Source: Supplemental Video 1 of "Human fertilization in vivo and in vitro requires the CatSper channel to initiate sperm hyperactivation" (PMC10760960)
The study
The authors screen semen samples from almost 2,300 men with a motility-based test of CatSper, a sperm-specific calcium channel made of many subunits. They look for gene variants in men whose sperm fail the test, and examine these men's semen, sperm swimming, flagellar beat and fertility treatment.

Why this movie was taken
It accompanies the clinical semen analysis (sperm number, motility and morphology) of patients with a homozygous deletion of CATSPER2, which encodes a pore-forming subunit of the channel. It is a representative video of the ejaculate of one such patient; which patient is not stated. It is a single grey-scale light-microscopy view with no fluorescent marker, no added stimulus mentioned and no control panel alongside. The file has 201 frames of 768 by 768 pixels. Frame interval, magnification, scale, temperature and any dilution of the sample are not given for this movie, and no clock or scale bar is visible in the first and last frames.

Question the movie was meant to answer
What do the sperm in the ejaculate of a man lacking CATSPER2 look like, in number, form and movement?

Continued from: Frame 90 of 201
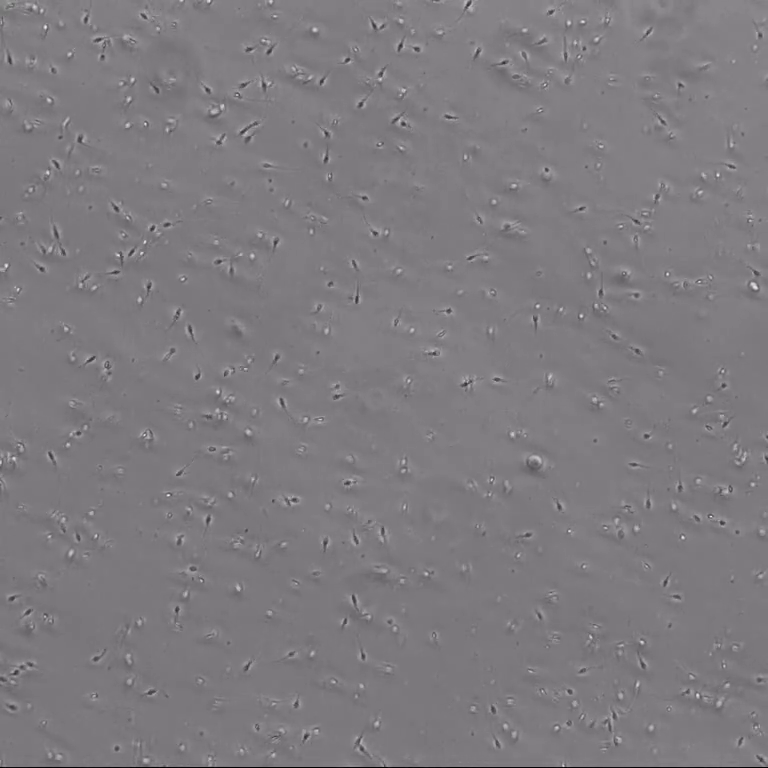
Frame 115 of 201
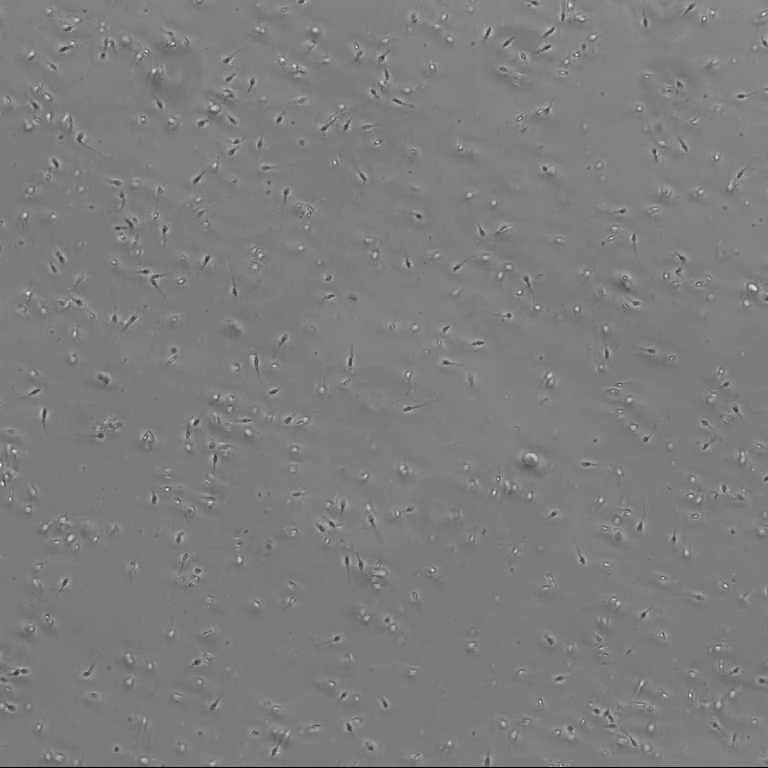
The sperm are holding their forward drive over a longer run, with straight paths rather than the thrashing typical of hyperactivation. Left of centre, one cell descends steadily by three to four head lengths with its tail stretched out behind, then reaches a cluster where its identity is lost. The cell it had been drawing away from climbs the other way, meets another climber and passes close to it, and the two then diverge, each gaining roughly six head lengths. Neither is captured, further support for chance encounters.

Nearer the edge, a third sperm climbs only about four head lengths at a fairly even pace. A small, angular bright body between these swimmers stays put, so flow cannot explain their travel. Each course probably reflects a near-symmetric, dynein-driven beat, or rolling that averages out asymmetry, without working CatSper. The difference in gain again suggests unequal thrust or drag between cells, not a channel effect. Other cells still hardly advance, so motility remains mixed.

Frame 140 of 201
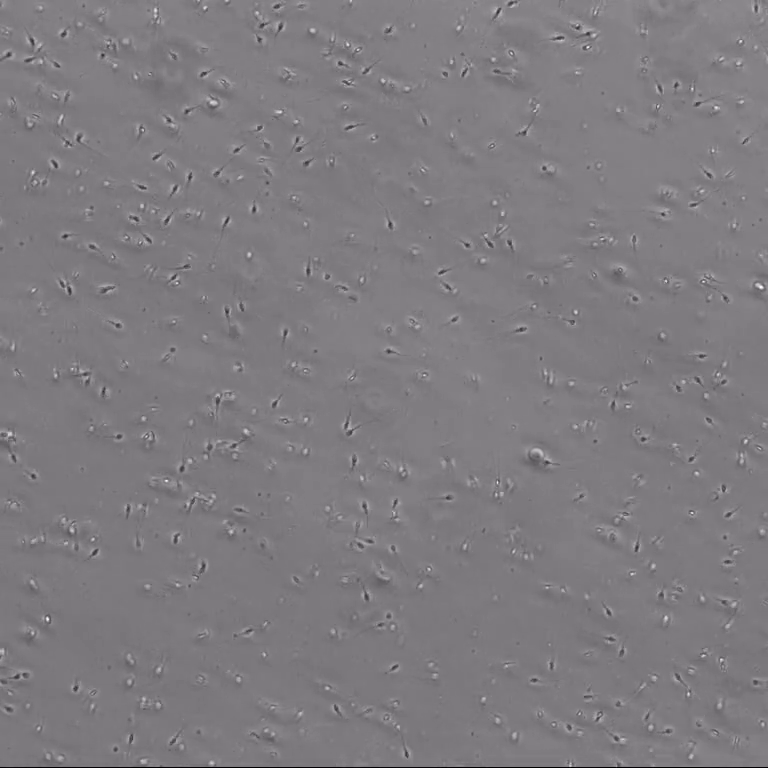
The sperm are keeping up steady forward swimming on several independent headings, so the drive established without CATSPER2 shows no decline. In the upper left of the field, one cell leaves a small cluster and travels sideways by about five head lengths, its tail drawn out behind. Another climbs about four at an even pace, while a third descends about three over the later part of the interval. Such near-straight courses probably come from a balanced dynein-driven beat, or rolling that cancels its asymmetry.

Close by, a different sperm holds its place and heading throughout, with its long tail stretched out almost unchanged. It is probably immotile or very weak, a clearer case than cells that merely fail to advance.

A sperm swims head-first in a straight line to the large round body, and its head now touches the edge with the tail pointing back along the approach. The body has shifted by about half its width, but mostly while this sperm was still about two head lengths or more away. The shift is therefore more likely slow drift in fluid stirred by many swimmers than a nudge from this cell. Whether the sperm binds is open; the previous visitor left.

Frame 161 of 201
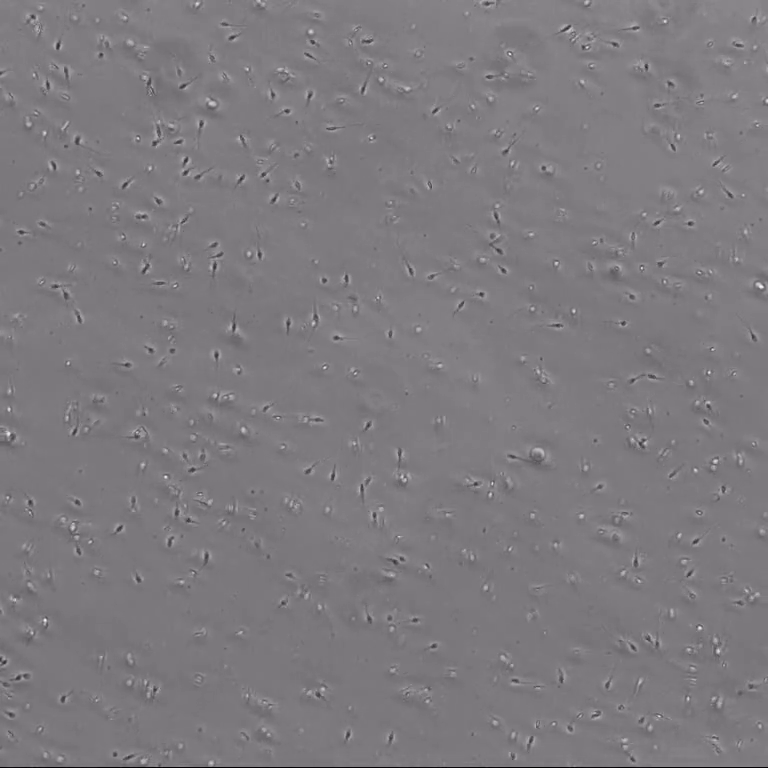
The sperm are still pushing themselves along independent, fairly straight courses, with no visible fading of thrust. In the upper left, one sperm descends with its tail behind it while a near neighbour climbs past, each by about four to five head lengths, so flow cannot be carrying them. Nearby, two cells travel one behind the other for a similar distance and keep their spacing, suggesting similar net thrust. Below them, two overlapping cells pull apart in opposite directions. The one heading outward meets a close pair and swims across it at an unchanged pace, about a fifth of a head length per frame. The pair itself is parting: one member advances about three head lengths, the other about one. Neither encounter ends in capture.

The long-tailed sperm noted earlier keeps its place and heading, strengthening the case that it is immotile or very weak.

The sperm that touched the large round body has slid along its lower edge and out on the opposite side, head leading throughout, with no loss of pace. Its tail still spans the gap to the body. It was therefore probably passing over or under rather than binding.

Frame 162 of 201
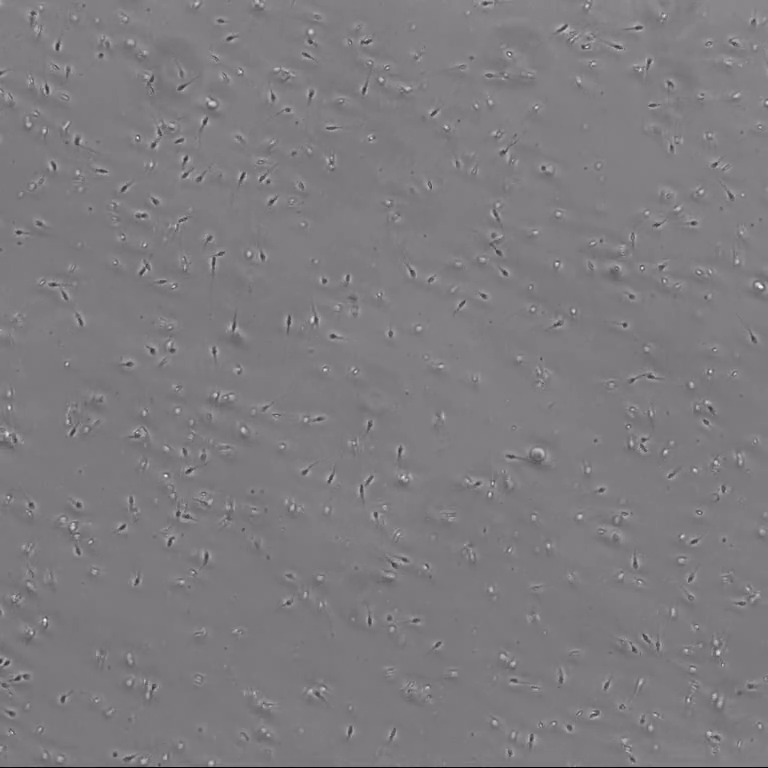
The sperm make only a short advance in this step between consecutive frames, about a fifth of a head length for a typical swimmer, and a few heads swing conspicuously. Below the large round body, one head turns from oblique to nearly horizontal with little net travel. Toward the right edge, another tilts from steep to shallow while creeping forward, as a neighbour turns steeper. These mixed swings rule out a shared flow and probably reflect stroke-driven yaw or roll without working CatSper, though a lasting turn would look the same here. In the upper left, the head of one of two close cells shifts away from the other by about half a head length, part of which may be yaw.

The sperm beside the round body shifts by only a fraction of its head length, its usual amount per frame, and its tail still reaches the body. So small a step cannot show whether the tail is held, but it gives no sign that the cell has stopped.

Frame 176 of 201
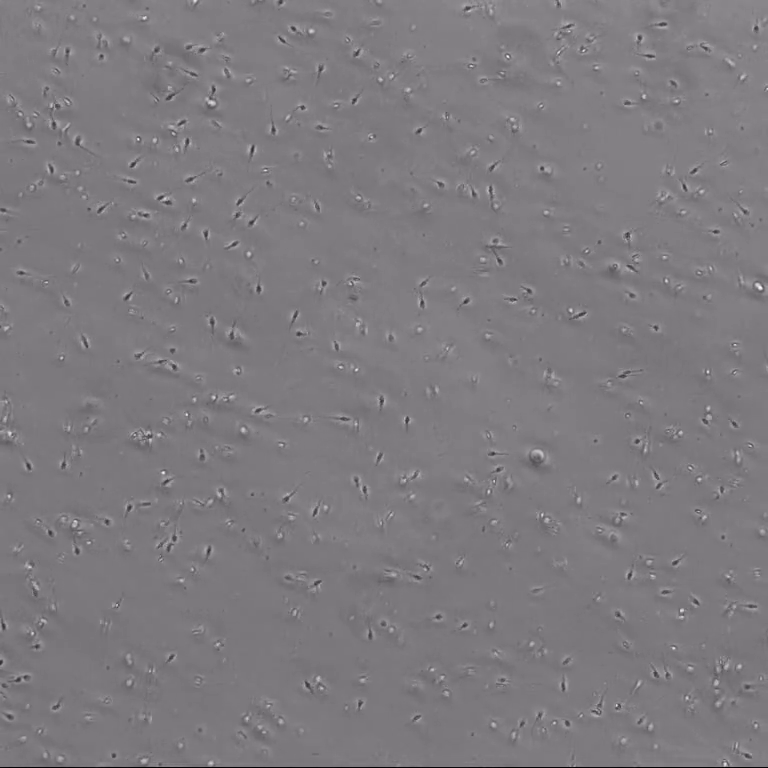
The sperm beside the large round body keeps advancing on its own thrust. Its head moves away steadily by about two head lengths while the body stays put, and the visible tail, which had spanned the space between them, now ends short of it. A taut tether would have stopped the head or dragged the body, so crossing or loose contact is likelier than binding. The faint tail tip could still touch.

Toward the lower right, three close neighbours separate: one climbs obliquely, tail trailing, by about three head lengths, while the other two descend side by side by a similar distance, keeping near-parallel headings. An upright cell above them gains only one to two head lengths. Opposed travel excludes flow, and these steady courses again fit a basic dynein-driven beat running without CATSPER2, with thrust or drag differing between cells. The swimming mode and mixed motility have not visibly changed.

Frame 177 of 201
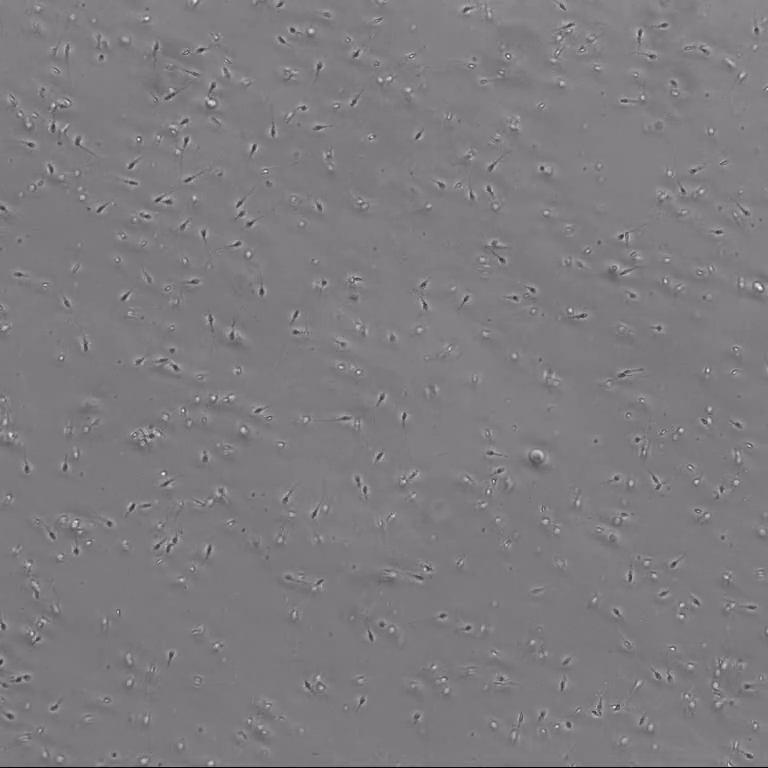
The sperm again advance only slightly in this single step between consecutive frames, and a few heads swing or roll, with no change in swimming mode. Most swimmers gain about a fifth of a head length and turn only slightly. In the left of the field, two downward-facing neighbours creep forward by a fraction of a head length as one head swings from oblique to upright and the other straightens slightly. Such swings fit stroke-driven yaw, although a lasting turn would look the same here.

Lower down, another sperm's head shifts by about half a head length or more while it changes from dark and oblique to small, upright and hollow-looking, and its tail drops from view. The cell has probably rolled or dipped in depth, as its beat need not stay in the focal plane.

The sperm leaving the large round body makes a short advance in keeping with its recent pace, so nothing holds it visibly in this step.

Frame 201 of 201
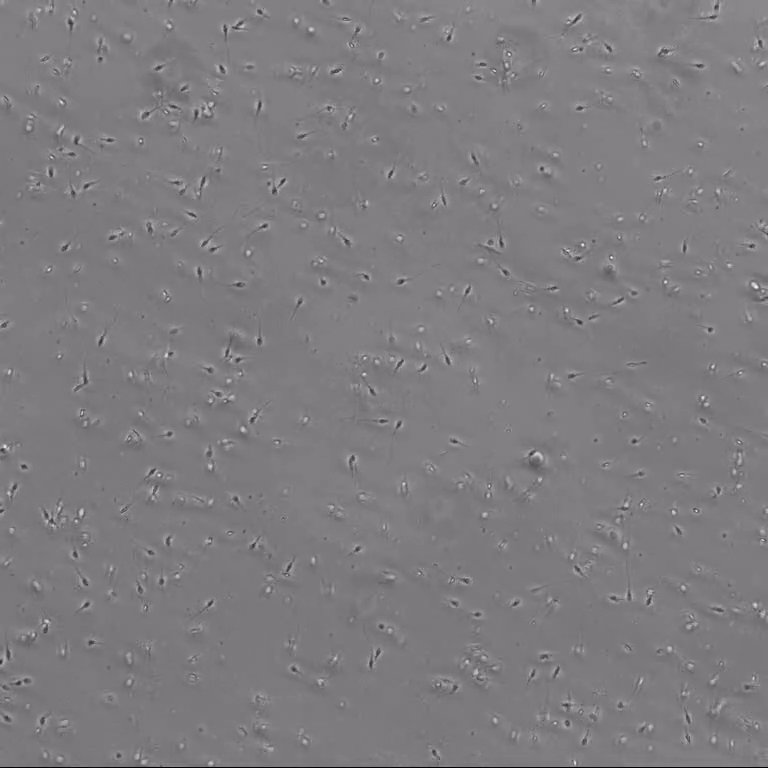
The sperm end the movie still driving themselves along independent, fairly straight paths. Left of centre, one descends at an even pace by about five head lengths, while a near neighbour climbs a similar distance past a third moving sideways. All three hold course through this close crossing, so neither flow nor sticking explains their travel. An upright sperm beside the descender gains only one to two head lengths, and another below it mostly rocks in place, so thrust or drag still differs between cells.

Another sperm swims straight to the large round body, tail trailing, and its head overlies the upper edge as the movie ends; this contact alone does not show binding.

Across the movie, this ejaculate shows abundant sperm, typical head-and-tail forms among those in focus, and mixed motility in which roughly two-thirds of the sperm that could be followed swim progressively. Spermatogenesis and the basic beat, presumably dynein-driven, therefore do not require CATSPER2. A normal count or morphology score cannot be assigned from this view, and fertilizing ability and hyperactivation remain untested. Swimming like this could easily hide the channel defect in routine semen analysis.

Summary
Human sperm swim because dynein motors, powered by ATP, slide the flagellar microtubules. CatSper normally adds calcium signals that reshape this beat, including hyperactivation. This man lacks CATSPER2, so his sperm should have no working channel, yet most that can be followed swim throughout. Frame intervals are unknown, so times are frame numbers.

At frame 1, hundreds of sperm fill the field. By frame 7, neighbours advance head-first in opposite directions, which shows self-propulsion rather than flow. Sustained runs follow: about five head lengths over frames 50–75, up to six or more over frames 90–115, and about five again over frames 176–201. A typical swimmer gains about a fifth of a head length per frame. In single steps (frames 21–22, 161–162, 176–177) most heads turn by less than about 15 degrees and a few swing much more, probably stroke-driven yaw or roll. Throughout, a minority rock, creep or stay still. Most close groups followed came apart, so they were probably chance encounters. The share of swimmers, roughly two-thirds of the in-focus heads followed, and their speed stay nearly constant from start to end. Swimmers that could be tracked kept nearly straight paths, and none switched to vigorous thrashing, though erratic cells would be harder to track.

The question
The movie answers partly. Movement is answered best: most sperm that can be followed swim progressively without CATSPER2, alongside weak and apparently immotile cells (frames 33, 75, 115, 140, 201). The share is approximate, because defocused cells were left out and debris may count as still heads. Sperm are abundant in every frame, but concentration cannot be given without scale, chamber depth or dilution. In-focus cells have a tapered head and a single thin tail (frames 1, 84, 201), with no obvious shared defect, but defocus and the absence of staining prevent morphology scoring. The ejaculate therefore looks broadly ordinary, and the channel defect could go unnoticed in routine analysis. One patient without a control cannot show that these features are normal. Hyperactivation and fertilization were not tested.

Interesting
1. Heads switch between dark and pale or hollow-looking while advancing (frames 87–90, 176–177). This could be rolling without CatSper. Other work reports that human sperm rotate without functional CatSper (study cited in PMC10879342), whereas mouse sperm lacking CatSper1 roll defectively (PMC5362262). Confidence is moderate to low, because depth changes look similar. High-speed dark-field or three-dimensional tracking against control sperm would test it.

2. Neighbours sharing fluid differ greatly in travel (frames 33–47), and one long-tailed sperm stays put from the first frame to the last. Energy supply, beat, surface drag or death could explain this. The difference is certain, its cause unknown. Single-cell beat analysis with viability and mitochondrial stains, on non-stick surfaces and with controls, would separate these.

3. Four in-focus sperm meet the large round body: one is leaving it at frame 1, two cross it (frames 58–78 and 136–176) and one reaches it at the end. The two crossings show no loss of pace, and random spots in the field receive about two such visits, with four or more not unusual. Chance passage therefore suffices, and neither attraction nor binding is supported. The body could be a leukocyte or immature germ cell; confidence in its identity is low. CD45 or peroxidase and germ-cell markers would identify it, and encounter and dwell times compared with inert beads would test for weak adhesion.

